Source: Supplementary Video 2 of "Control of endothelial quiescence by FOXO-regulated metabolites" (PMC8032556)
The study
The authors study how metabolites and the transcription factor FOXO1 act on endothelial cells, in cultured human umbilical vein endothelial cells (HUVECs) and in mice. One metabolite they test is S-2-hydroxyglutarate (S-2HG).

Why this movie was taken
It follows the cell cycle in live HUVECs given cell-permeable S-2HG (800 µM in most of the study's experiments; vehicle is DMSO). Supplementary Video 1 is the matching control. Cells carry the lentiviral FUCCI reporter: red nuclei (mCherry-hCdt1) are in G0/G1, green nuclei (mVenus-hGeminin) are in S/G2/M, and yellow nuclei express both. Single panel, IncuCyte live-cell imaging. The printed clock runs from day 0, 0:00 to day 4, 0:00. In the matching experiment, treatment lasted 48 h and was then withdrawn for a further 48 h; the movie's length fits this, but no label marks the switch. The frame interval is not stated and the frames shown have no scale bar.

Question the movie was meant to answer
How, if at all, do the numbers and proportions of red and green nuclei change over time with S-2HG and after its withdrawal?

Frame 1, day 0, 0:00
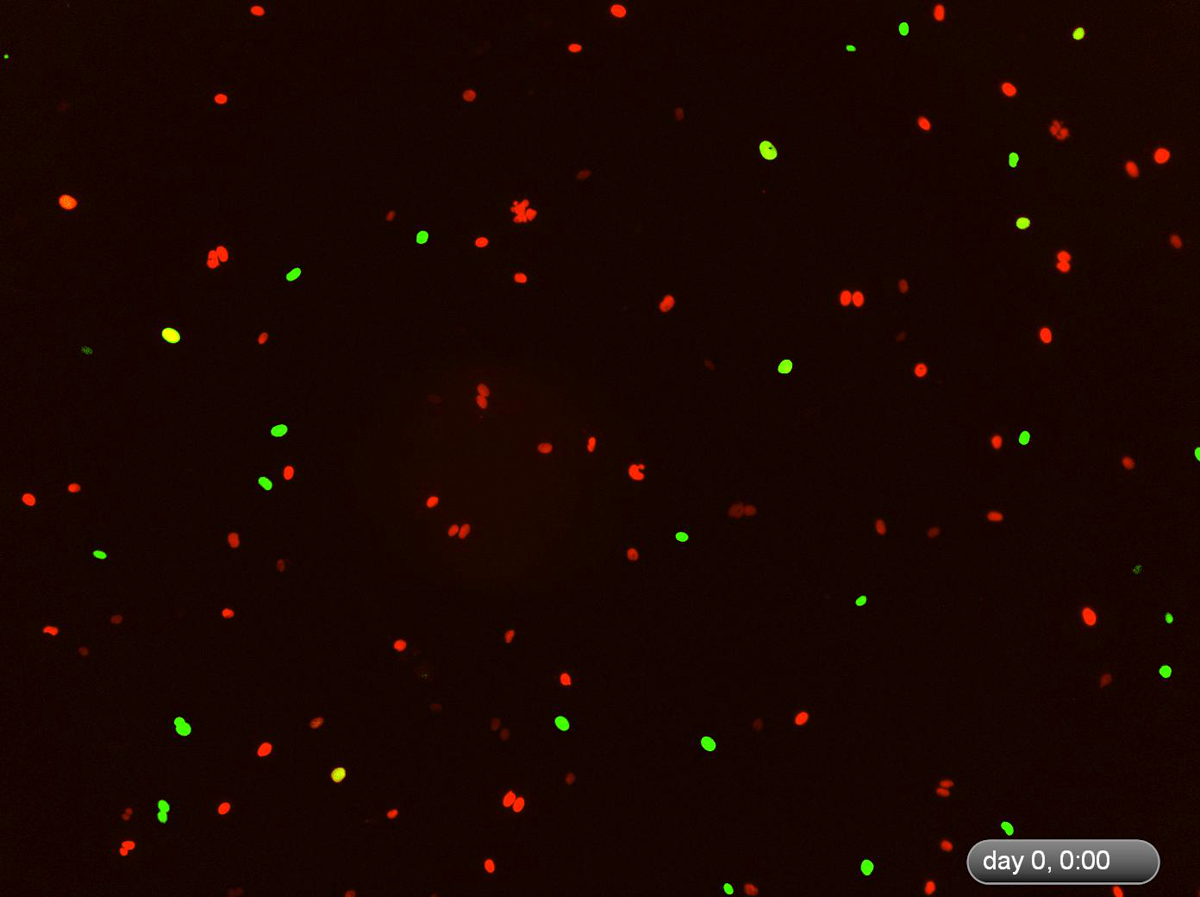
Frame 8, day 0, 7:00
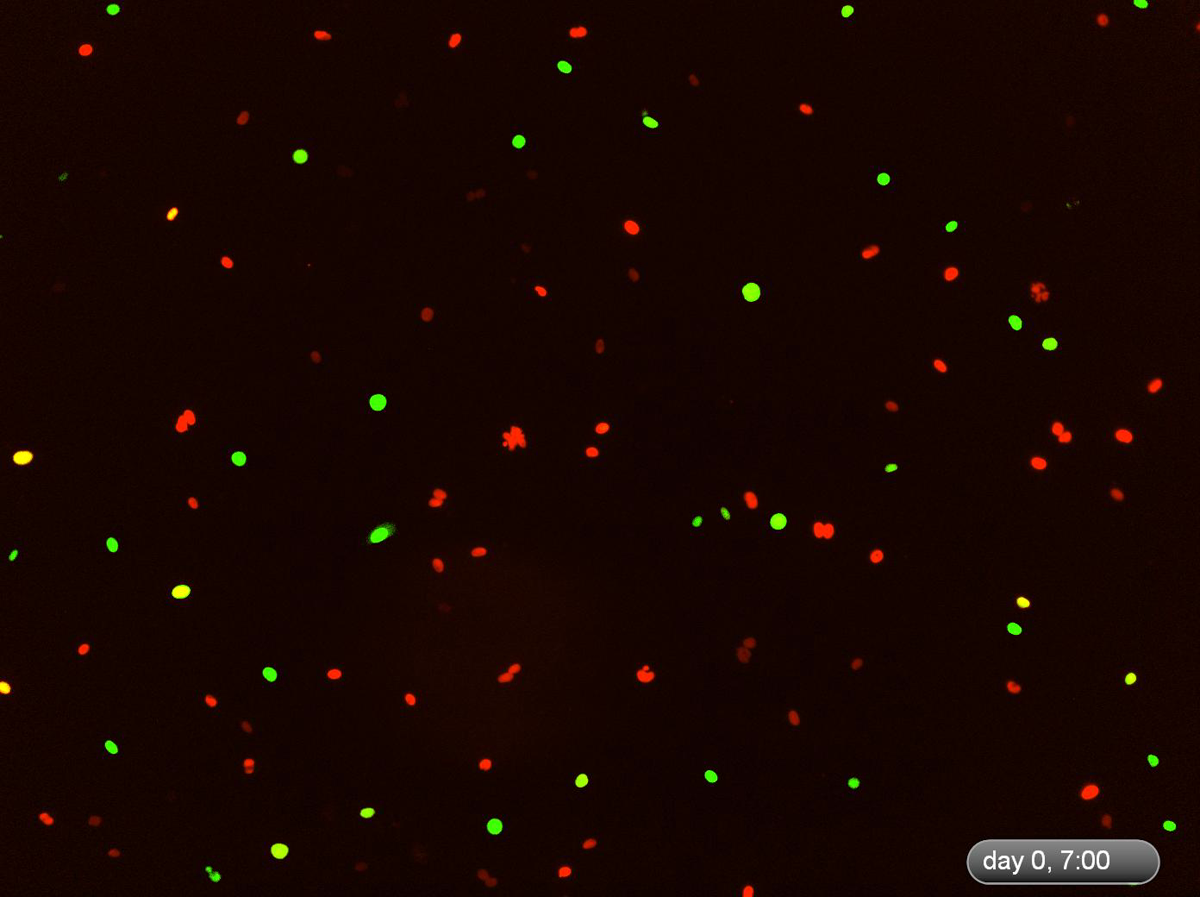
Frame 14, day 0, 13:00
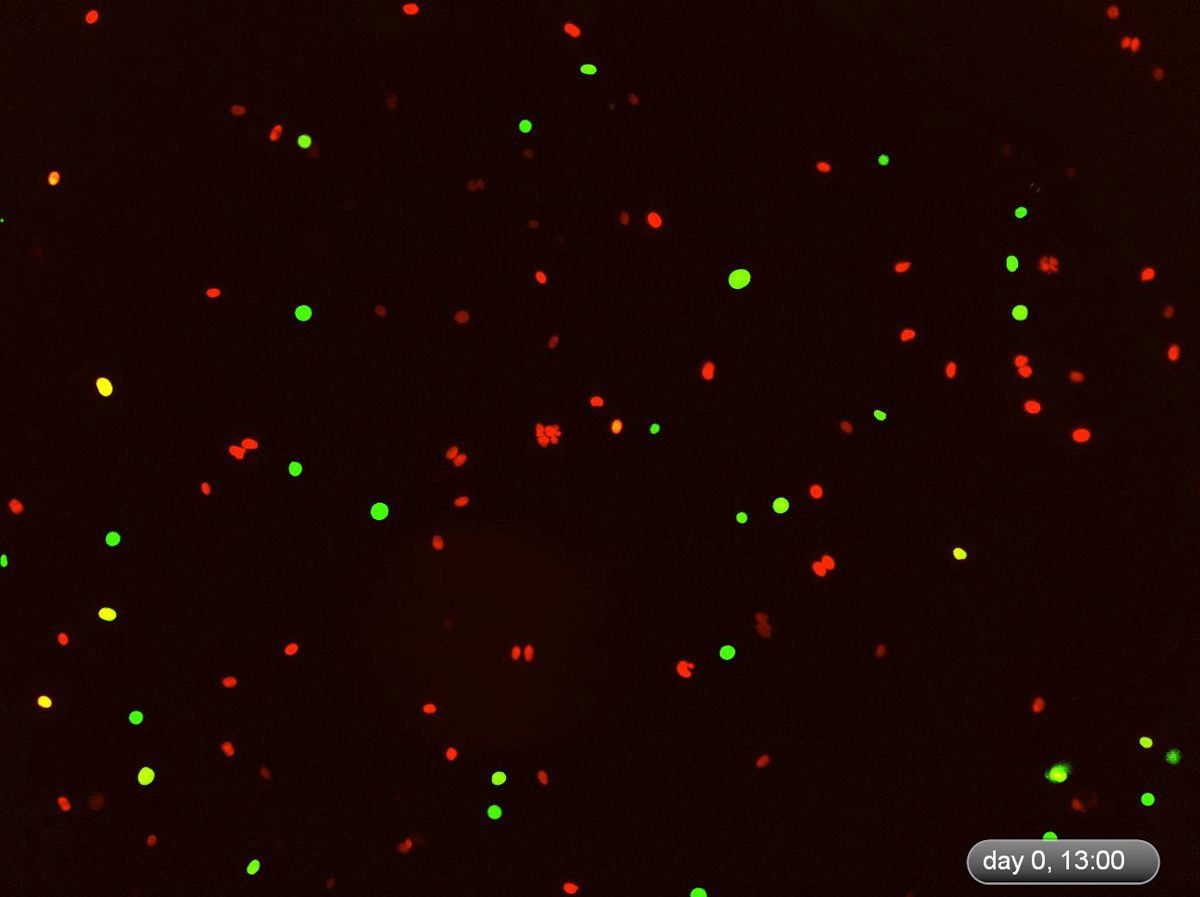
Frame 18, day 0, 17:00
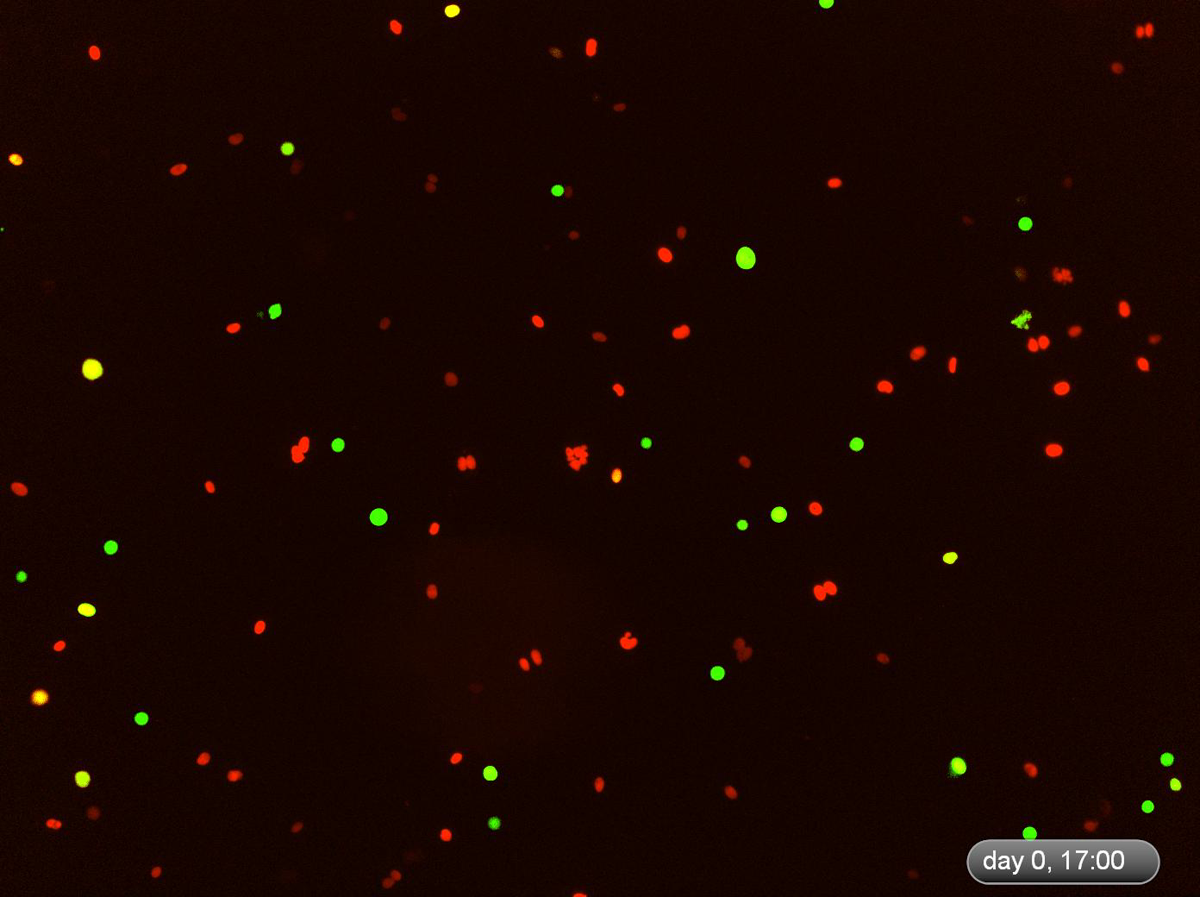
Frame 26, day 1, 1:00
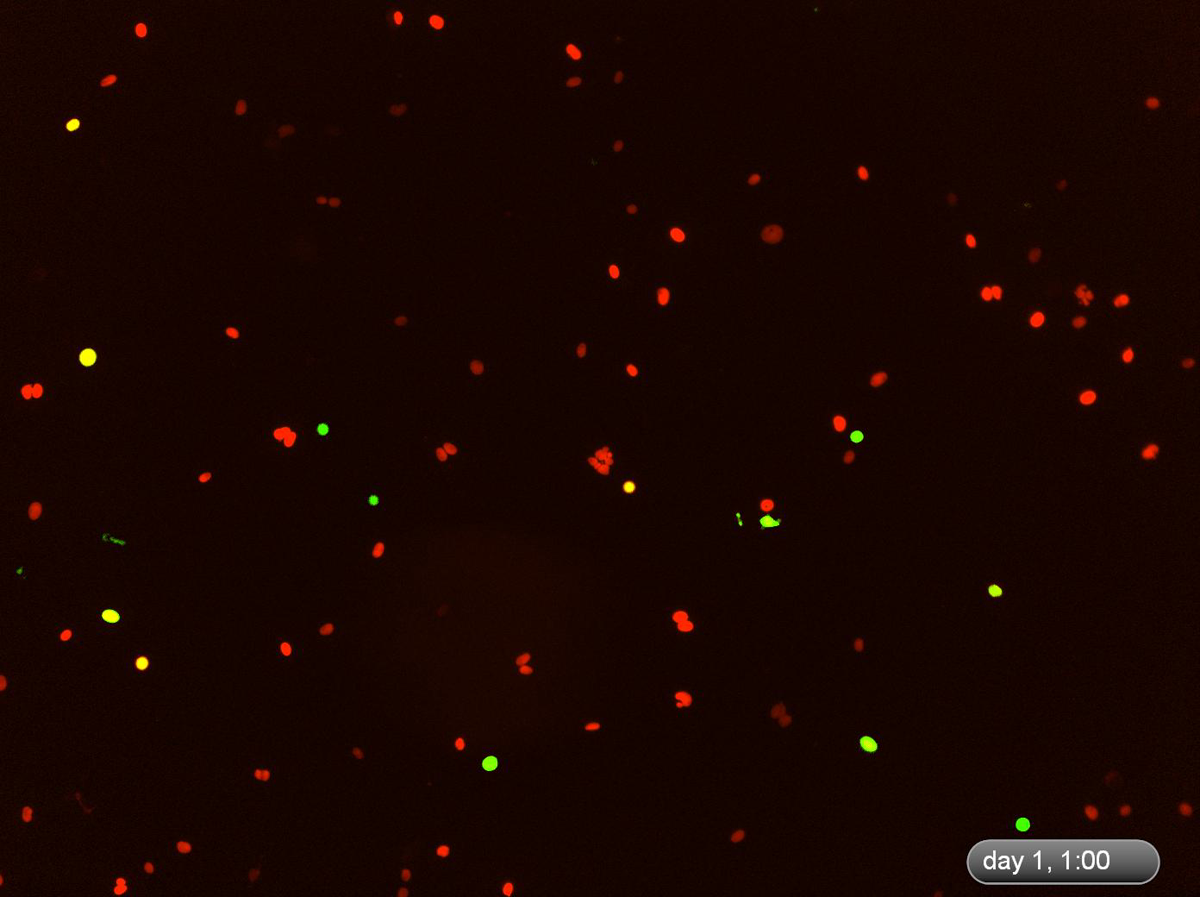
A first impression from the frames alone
A metabolite tested for quiescence also traps S/G2/M cells as undivided spheres, many of which then fragment. Seen: hGeminin bodies become smooth and round from about 5:00, well over half are round by 17:00, and none resolves into two daughters. One cell leaks hGeminin at 5:00-8:00, becomes a sphere at 9:00, and stays intact about 11 h before breaking up at 20:00. Established: HUVEC mitosis normally lasts about an hour, and the matching control cell split within two hours. Inference: S-2HG blocks mitotic completion as well as G1 exit, so part of the apparent shift to G0/G1 comes from selective loss of S/G2/M cells. Chromosomes are unlabelled, so rounding in G2 or dying S-phase cells remains possible. Ester or dose toxicity restricted to cycling cells is also possible.

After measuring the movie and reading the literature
Cycling cells given S-2HG round up, break
In one movie of vessel-lining cells given S-2HG, 22 of the 32 cells still in the growing and dividing phases at 16 hours stood as round bodies, or became so, instead of dividing, and 18 of those 32 later broke apart, although what stopped and killed them was not tested.

The decisive tests are missing: this movie has no chromatin, spindle, phospho-H3 or caspase signal, and no inert octyl ester, so neither mitosis nor S-2HG as the cause can be shown. What follows concerns one S-2HG field and one control field.

SEEN. Control green nuclei typically swell or spread for about one hourly frame and then give two small daughters. Under S-2HG many become smooth discs that last for hours. Round bodies rise from 1 of 27 to 21 of 32 by 16:00. Round runs of at least six hours occur in 28 of 59 tracks, against 0 of 99 in the control. Of 32 objects green at 16:00, 18 were or became round and broke up, four were round and faded or vanished, seven became one red nucleus, one persisted and two were unresolved; none of the 30 resolved was seen to divide. The first reader's cell behaves as described. Red objects did not fall (57 to 64).

LIMITS. That cohort favours long-lived bodies, and many early tracks are unreadable, so divisions before 16:00 remain possible. The swollen-last-frame test gave 0 of 56 against 48% of 65 in control, so it misses about half of control endings.

INFERRED. A failed mitosis followed by death fits best (about 0.65). Swelling of at least 1.25-fold marks 10 of 15 scorable onsets, staggered in time, and hGeminin persists. Against it: five of 15 onsets swell little or not at all, some spheres are small or yellow, and seven of 32 cells leave green undivided without a sphere. Long round runs also recur after the wash (11 of 47 tracks of at least four hours), which a direct and quickly reversible action of S-2HG would not predict. Toxicity of the ester or dose in cycling cells stays open.

SOURCE PAPER. It reads the movie as reversible G0/G1 arrest and reports no apoptosis. Fig. 2g falls over the period of spheres and break-up but cannot separate division from death, and its 48 h value is far above my count of 2 green to 64 red. Fig. 2f shows no cleaved caspase-3, and Fig. 2a shows slow growth; both speak against widespread death. G1 arrest itself is supported: green is nearly absent at 48 h and returns after washing.

LITERATURE. Searches found no 2HG-induced mitotic arrest. Nearest is the prometaphase delay after PHD1 loss. New is the fate of cycling HUVECs under octyl S-2HG, not its mechanism. Next: chromatin and phospho-H3 imaging at 5-24 h, inert ester, dose series, checkpoint inhibitor.

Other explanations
1) S/G2 cells rounding or dying without entering mitosis: about 0.3. For: small or yellow spheres, weak swelling in 5/15 onsets. Against: swelling >=1.25x in 10/15 and a control-like diffuse frame.
2) Octyl-ester or dose toxicity that hits cycling cells (a rival for the cause, compatible with a mitotic block): about 0.5. For: up to 800 uM, DMSO control only, one field. Against, weakly: red objects do not fall (57 to 64) and green cells return after washing.
3) Imaging, handling or focus artefact: <0.05. The control has the same imaging and the same jump; spheres appear before the jump (8/37 at f5).
4) Pure quiescence, every green cell dividing and then resting: <0.05 for the f17 cohort (0/30 resolved seen dividing), but not excluded for cells that left green before f17. G1 arrest of red cells is supported and separate.
5) Exit from G2 to a red state without division: 7/32, a minor fate; DNA content not measured.

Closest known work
Nearest opened: PMC3757158 (passages): loss of PHD1 delays HeLa, U2OS and RPE1 cells in prometaphase with disordered spindles, through Cep192 hydroxylation. Same: an enzyme of the class 2HG inhibits is needed for mitosis. Differs: siRNA, no 2HG, no endothelium. Left as new: long-lived undivided spheres and break-up of hGeminin-positive HUVECs under octyl S-2HG.
PMC8032556 (source, opened): same movie, read as reversible G0/G1 arrest without apoptosis.
PMC12316910 (passages): G2 DNA damage makes FUCCI RPE1 cells lose geminin and become G1-like without mitosis. Like the minor 7/32 fate; no 2HG.
PMC7618115 (passages): octyl S-2HG at 0.4 mM slowed early CD8 T-cell division without affecting viability, which speaks against general ester toxicity at half the dose but in another cell type.
PMC8033037 (review, passages): my mitosis search words gave no report of mitotic arrest.
Not opened (abstract only): PMC12306753, L-2HG and centromere conformation in male germ cells; PMC9520339 and PMC4868679, death or slippage after spindle drugs.

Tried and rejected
First tracking failed at the frame 7-8 jump; redone with point matching. Lobed red clusters as products of mitotic slippage: dropped, since they are present by frames 4-8. 'Every green cell becomes a sphere': rejected, 7/32 turn red undivided. 'No cell ever divides': narrowed to 0 of 30 resolved in the f17 cohort, since early tracks are often unreadable. 'Only with S-2HG present': rejected, 11/47 post-wash tracks are round >=4 h and 8/47 >=6 h, against 15/195 and 2/195 in control. Permanent block: rejected, green cells return after the wash and two giant cells appear to split at f97. A control cohort at f9 was drawn but tracks broke too often for a full fate table; it shows several clear divisions and no long-lived sphere. Not run: a fate table of all cells green at f1-8.

